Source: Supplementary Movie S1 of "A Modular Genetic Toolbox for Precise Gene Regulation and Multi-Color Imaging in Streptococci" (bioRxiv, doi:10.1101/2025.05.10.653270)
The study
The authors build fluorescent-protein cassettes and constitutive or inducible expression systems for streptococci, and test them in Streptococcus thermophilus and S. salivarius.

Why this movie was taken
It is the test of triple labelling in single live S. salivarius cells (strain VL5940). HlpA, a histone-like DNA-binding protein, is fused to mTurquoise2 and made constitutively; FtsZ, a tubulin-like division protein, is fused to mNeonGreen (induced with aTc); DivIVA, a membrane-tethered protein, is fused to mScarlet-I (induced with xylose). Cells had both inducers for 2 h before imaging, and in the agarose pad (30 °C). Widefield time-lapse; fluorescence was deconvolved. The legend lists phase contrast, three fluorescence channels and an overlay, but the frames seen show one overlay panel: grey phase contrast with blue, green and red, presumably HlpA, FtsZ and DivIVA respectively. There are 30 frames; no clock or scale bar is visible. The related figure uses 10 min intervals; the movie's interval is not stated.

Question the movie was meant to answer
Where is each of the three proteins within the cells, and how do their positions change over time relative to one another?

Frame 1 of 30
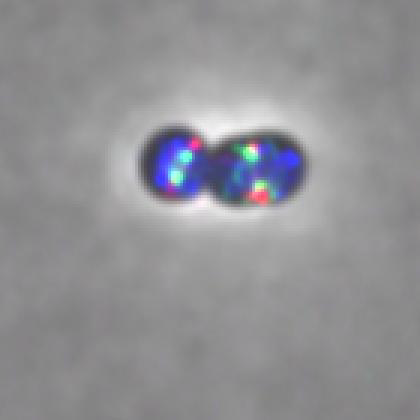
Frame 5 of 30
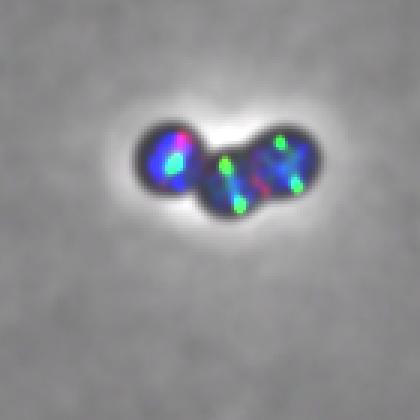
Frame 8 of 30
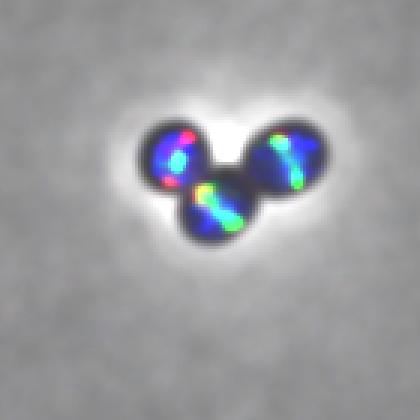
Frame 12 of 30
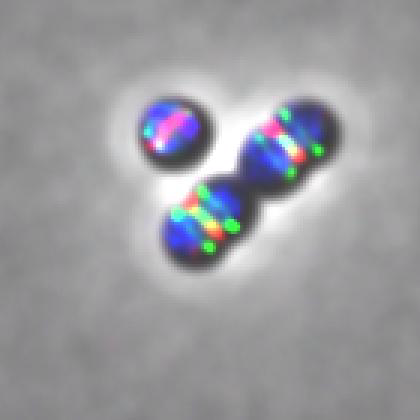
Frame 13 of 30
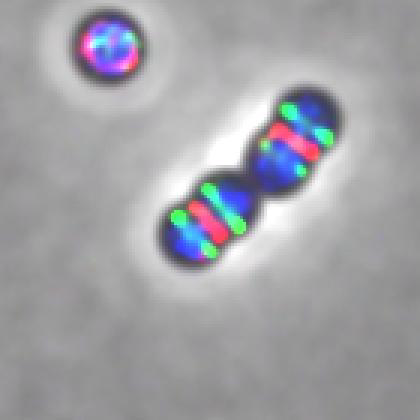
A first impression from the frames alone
The cell inheriting the oldest traceable pole lags repeatedly and then stops growing. Seen: tracing poles through the chain, the arrested outer cell carries the longer cell's original outer pole. The other outer cell's free pole instead comes from the junction with the round cell, so it is younger. My summary treated the two outer poles as equally old, which was too quick. The old-pole branch forms its new FtsZ ring later (frames 4-5), branches FtsZ later (10-12), sits beside the septum that keeps DivIVA longer (15-18), and then arrests. The round cell, also arrested, carries the other original outer pole. Inference: old-pole inheritance, or something retained with it, could slow growth. The old-pole cell did grow through its first divisions, so any effect would have to be cumulative, and chance remains plausible.

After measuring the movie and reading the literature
One chain-end streptococcus never grows; old-pole ageing unproven
In one small chain of streptococci, the cell with the oldest traceable end did not grow in about 75 minutes after birth, but its mother had grown at least as fast as the mother's sister and its own sister grew fastest of all, so a lineage slowed step by step by its old pole is not shown.

The test that would separate pole age from chain position cannot be run here: one movie, one unbroken chain. The test of a repeated growth lag was run and came out against it.

Streptococci of this kind divide in one plane, so end cells always hold the oldest poles. The first reader proposed that the cell with the oldest traceable pole lags repeatedly and then stops.

The pole trace holds at the right-hand end: the outer cell, Lb2, carries the long starting cell's outer pole and no cells change order. Calling the other free pole younger requires the round cell to be a sister. It is out of phase at frame 1, slides along its neighbour and is detached by frame 12, so that remains an assumption.

The lack of growth is real. Lb2 stays near 0.7 um2 over frames 15-30, within 0.02 /h of zero at four thresholds, while 3 of 3 relatives grow at 0.43-0.71 /h. The round cell is also static, making 2 of 5 cells. Whether Lb2 would restart is unknown; the movie ends about 75 min after its birth. Its FtsZ ring never splits and narrows, but a growing sister's ring narrows too before splitting, so narrowing is not a sign of arrest.

The lags are small. FtsZ appears weaker in Lb for frames 2-4, branches one to two frames later, and Lb's septal DivIVA fades one frame later. Against this, Lb grew at least as fast as La (0.90-0.95 versus 0.75 /h), caught up in ring width by frame 12, and at frames 13-14 the old-pole daughter had the stronger new ring of its pair. Its sister then grew fastest and split first. The stop came abruptly after birth.

In favour of pole age, the older-pole cell is slower in 2 of 2 last-generation pairs, the direction known in E. coli, where light pulses enlarge the difference. Against, 1 of 1 earlier pair does not show it. The chance of one arrest hitting this cell is one in four, and of both arrests hitting the original ends one in ten if the round cell counts, for a pattern chosen after viewing. I favour sporadic arrest of untested cause (0.6) over pole age (0.1).

Figure 7c shows the same non-growing cell through 140 min and the text does not mention it; Figs 6, S4 and S5 show no lineages. My searches found no streptococcal pole-age study. What is left as new is one case. Many chains, including broken ones with new poles at the ends, with light and inducers each withheld, would decide it.

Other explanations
1. Old-pole inheritance arrests growth (0.1). FOR: 2 of 2 last-generation pairs rank old below new (Lb2 < Lb1, La1 < La2), the direction known in E. coli, where 490 nm pulses widen the difference. AGAINST: 1 of 1 first-generation pair does not (Lb at least as fast as La); ring order in the Lb2/Lb1 pair is reversed at frame 13. Chance: 1 of 4 that one arrest hits this cell; 1 of 10 that two of five hit both ends, only if R counts. Pattern picked after viewing. Test needed: pole age separated from position; cannot be run here.
2. Chain-end position or surroundings (0.13). FOR: wholly confounded with pole age in an unbroken chain. AGAINST: La1, also an end cell, grows; end cells of four should not be more nutrient-limited.
3. Unequal label or damage partition unrelated to pole (0.1). Overlay is saturated, so this cannot be tested; red and blue excess in Lb2 is not distinctive.
4. Tracking, focus or segmentation artefact (<0.05). AGAINST: flat area at four thresholds and a round cell in the separate phase panels of Fig 7c.
5. A long pause rather than permanent arrest cannot be excluded: the movie ends about 75 min after birth. This concerns the wording, not the cause.

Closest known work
Nearest: PMC6137065 (opened passages), E. coli: old daughters divide more slowly than new daughters (ON faster than OO, NN faster than NO), with position controlled. Same: direction in 2 of 2 last-generation pairs. Differs: hundreds of cells, rods, modest differences and stable growth; here one chain and one complete arrest.
PMC11963536 (opened passages), E. coli: light pulses widen the old/new difference; old daughters arrest more near starvation; no spontaneous arrest seen in 11,496 unstressed cells.
PMC6386697 (opened passages), S. pneumoniae: nascent FtsZ rings leave the septum while DivIVA stays until late. Explains the normal ring branching; no pole age or arrest in the passages read.
PMC13712964 (opened passages), S. pneumoniae: StkP-dependent phosphorylation varies among newborn cells; no link to arrest or pole age in the passages read.
PMC5478097 (not opened, abstract only): no ageing of old-pole lineages in fission yeast.
Left as new: only one S. salivarius cell arrested beside a fast-growing sister; no old-pole effect is established. My searches returned no streptococcal pole-age study.

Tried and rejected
Plain and first seeded segmentations gave unusable rates for touching cells; replaced by seeded partition with convex hulls at four thresholds. R before frame 5 merged with L, so its area rate there was discarded, although the earlier mask gave about 0.75 um2 in frames 1-5. A steady growth lag of the old-pole branch was tested and failed. Ring narrowing as a mark of arrest was tested and rejected: growing Lb1 narrows too, and the test failed for La1 and La2. In a check, slopes starting at frame 13 are invalid because fragments were measured in early frames; only frames 17-30 of Lb2 were used. Ring lengths after splitting include several rings and were ignored. R's slight negative slope (-0.06 to -0.11 /h) follows its detachment and rolling and is not read as shrinkage. Per-cell label amount was not trusted. No duplicate frames.

